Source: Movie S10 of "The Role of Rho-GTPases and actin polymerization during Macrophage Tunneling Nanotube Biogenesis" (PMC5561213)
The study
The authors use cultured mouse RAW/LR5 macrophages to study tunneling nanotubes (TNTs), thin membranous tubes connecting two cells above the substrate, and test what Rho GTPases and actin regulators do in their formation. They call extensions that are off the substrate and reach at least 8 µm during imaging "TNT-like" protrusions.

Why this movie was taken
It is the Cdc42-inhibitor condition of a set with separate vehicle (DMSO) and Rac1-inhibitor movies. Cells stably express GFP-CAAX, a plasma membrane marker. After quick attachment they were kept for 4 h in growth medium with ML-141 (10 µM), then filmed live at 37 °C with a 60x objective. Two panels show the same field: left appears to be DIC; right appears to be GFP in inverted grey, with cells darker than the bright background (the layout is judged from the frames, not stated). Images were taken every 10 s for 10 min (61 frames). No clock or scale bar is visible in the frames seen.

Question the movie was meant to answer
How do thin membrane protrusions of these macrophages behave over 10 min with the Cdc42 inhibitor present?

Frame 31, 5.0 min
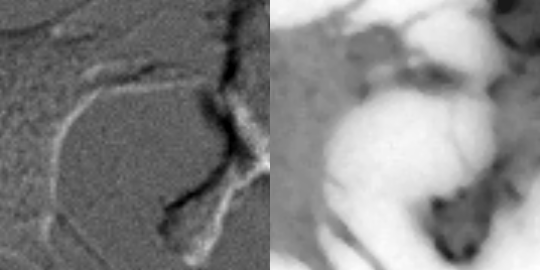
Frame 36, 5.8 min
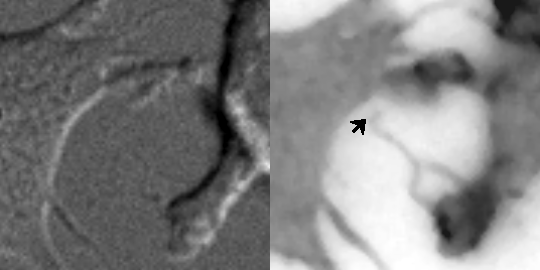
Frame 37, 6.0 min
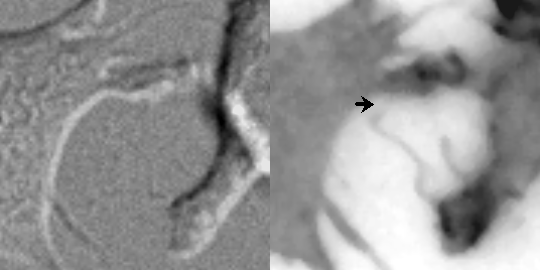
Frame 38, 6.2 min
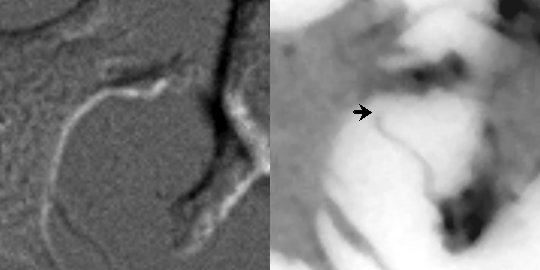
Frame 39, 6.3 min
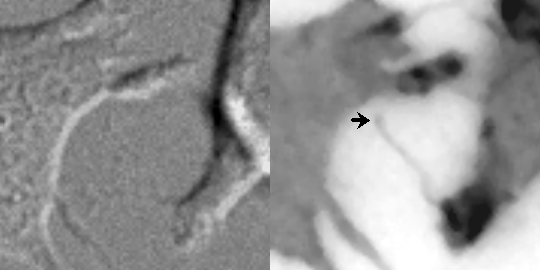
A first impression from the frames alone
The only clear long process emerges beside a fading veil and through a forked, holed base. Seen: a pointed arm within faint membrane at 5.3 min, a strand with a closed triangular opening at its base at 5.7-5.8 min, then a parted side arm at 6.0 min. Established: sheets can leave fibres at their edges as they withdraw, and TNTs can form by protrusion or by separation of cells. Inference: the TNT-like process may start as the rim of a raised sheet that perforates, which could bypass the usual filopodial starter and so tolerate Cdc42 inhibition. Because the tip is seen before the shaft, entry into focus could explain part of the apparent growth.

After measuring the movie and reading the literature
Thin cell process may swing into focus
In one drug-treated macrophage a thin process looks as if it is cut from a fading, holed sheet, but it may instead have risen out of focus beside a ruffle and come into view next to a second thin strand; height was never measured.

The first reader saw a pointed arm beside a fading veil, then a thin process with a triangular hole at its base, and proposed that the process is the rim of a raised sheet that perforates, a route that might tolerate Cdc42 inhibition. No z-stack or actin channel exists for these movies, so height and mechanism cannot be tested. What follows is one event.

The shapes are real. A tapered, blurred arm leaves the ruffle in frames 32-33; a closed triangle is present in frames 35-36; the right leg is a free arm in frame 37 and gone in frame 38. Drift and repeated frames do not explain it.

The sheet-rim reading is not supported, though not excluded. In frame 34 a small dark tip lies far from the ruffle with only haze between; one frame later the whole shaft is sharp. No sharp sheet edge is seen first. The triangle's interior brightens from 213-225 to 233 as its legs darken, which both a perforating sheet and focusing legs predict. The right leg is anchored close to where separate thin strands had shown at frames 26 and 29-31, and it comes away with a free tip. Two strands touching or overlapping is my preferred account. Against it, neither strand continues past the junction and a grey wedge remains in frame 37, so a true branch or webbed base is possible.

Focus entry has partial support elsewhere. Haze precedes the marked strand in 3 of 3 GFP fields. A tip precedes its shaft in 2 of 3: here and with the Rac1 inhibitor, but not in DMSO, where tip and shaft appear together between frames 11 and 12. Both other strands then keep lengthening in plane, and another DMSO strand extends while joined at its base, so real growth occurs too. The holed base is seen in 0 of these 2 other fields. Haze and sudden appearance are therefore not particular to Cdc42 inhibition in these examples. S8 appears to repeat the S9 event and is not counted.

Fig. 4a prints this event, including the fork at 370 s but not the closed triangle at 350-360 s. The paper calls precursors curved, sometimes branched and filopodia-like, and defines rate as maximum length over time to reach it. Late entry into focus could inflate that rate; three examples cannot show that it does.

In print, RAW264.7 cells carry filopodial tent poles with veils between them, and dominant-negative Cdc42 raises TNTs in neuronal cells. What is left is one example joining the two. Fast z-stacks of many initiations in vehicle and inhibitor would settle it.

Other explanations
(1) Rim of a raised sheet that perforates (first reader). For: the future triangle goes from 213-225 to 233 while dark legs appear; wedge in frame 37. Against: only blur, no sharp sheet edge in frames 32-34, and defocused legs predict the same change; the right leg has a free tip, which a rim lacks unless cut; holed base in 0 of 2 other fields. About 20% for the triangle. (2) True branched protrusion losing a branch. For: Y geometry, no crossing past the junction, and the paper says precursors can be branched. Against: after parting, the arm's base is at the shoulder, not on the shaft. About 25%. (3) Fast tip growth in plane, about 14 um/min apparent. For: the authors' arrows, their mean of about 9 um/min with ML-141, and in-plane lengthening in S9 and S11. Against: no sharp shaft in frame 34. About 30% as the main cause of the appearance. (4) Retraction fibre left by a withdrawing sheet. Against: free end, no attachment seen, gone within about 1 min. Under 10%.

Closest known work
Nearest: PMC8375126 (passages opened): lattice light-sheet of RAW264.7 finds filopodia embedded in ruffles as tent poles with a veil between, and a continuity between tent pole ruffling, wave ruffling and filopodia. Same cell lineage and spike-plus-veil geometry; differs in LPS or CSF stimulation, 3D imaging, no TNT-like outcome, no Cdc42 block. PMC8355319 (passages opened): tentpole-like filopodial extensions in RAW 264.7 but not bone-marrow macrophages; cites Condon 2018, not opened. PMC5180355 (passages opened): in neuronal CAD cells Cdc42/IRSp53/VASP oppose TNTs and dominant-negative Cdc42 increases them; different cell, no sheet origin. PMC10711657 (abstract opening only): TNTs by Eps8/IRSp53 linear actin. Left as new: one ML-141 example of a TNT-like process with a transient closed triangle at its base. A few searches found no report of a perforating veil becoming a TNT; limited coverage.

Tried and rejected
Drift and repeated frames: excluded. Integrated darkness: does not separate defocus, growth or a gathering sheet, and the ruffle moves. Right-leg anchor: favours a second strand, but the early strands are brief and faint. Focus entry as the whole story: rejected for S9 and S11, which lengthen in plane afterwards. Template matching of S8 to S9: best score (0.897) at one of three frames, unspecific otherwise, so identity rests on shapes and times seen by eye. Scale: S10 legend says 10 um bar, Fig. 4a says 5 um; the figure was used, so lengths are approximate.

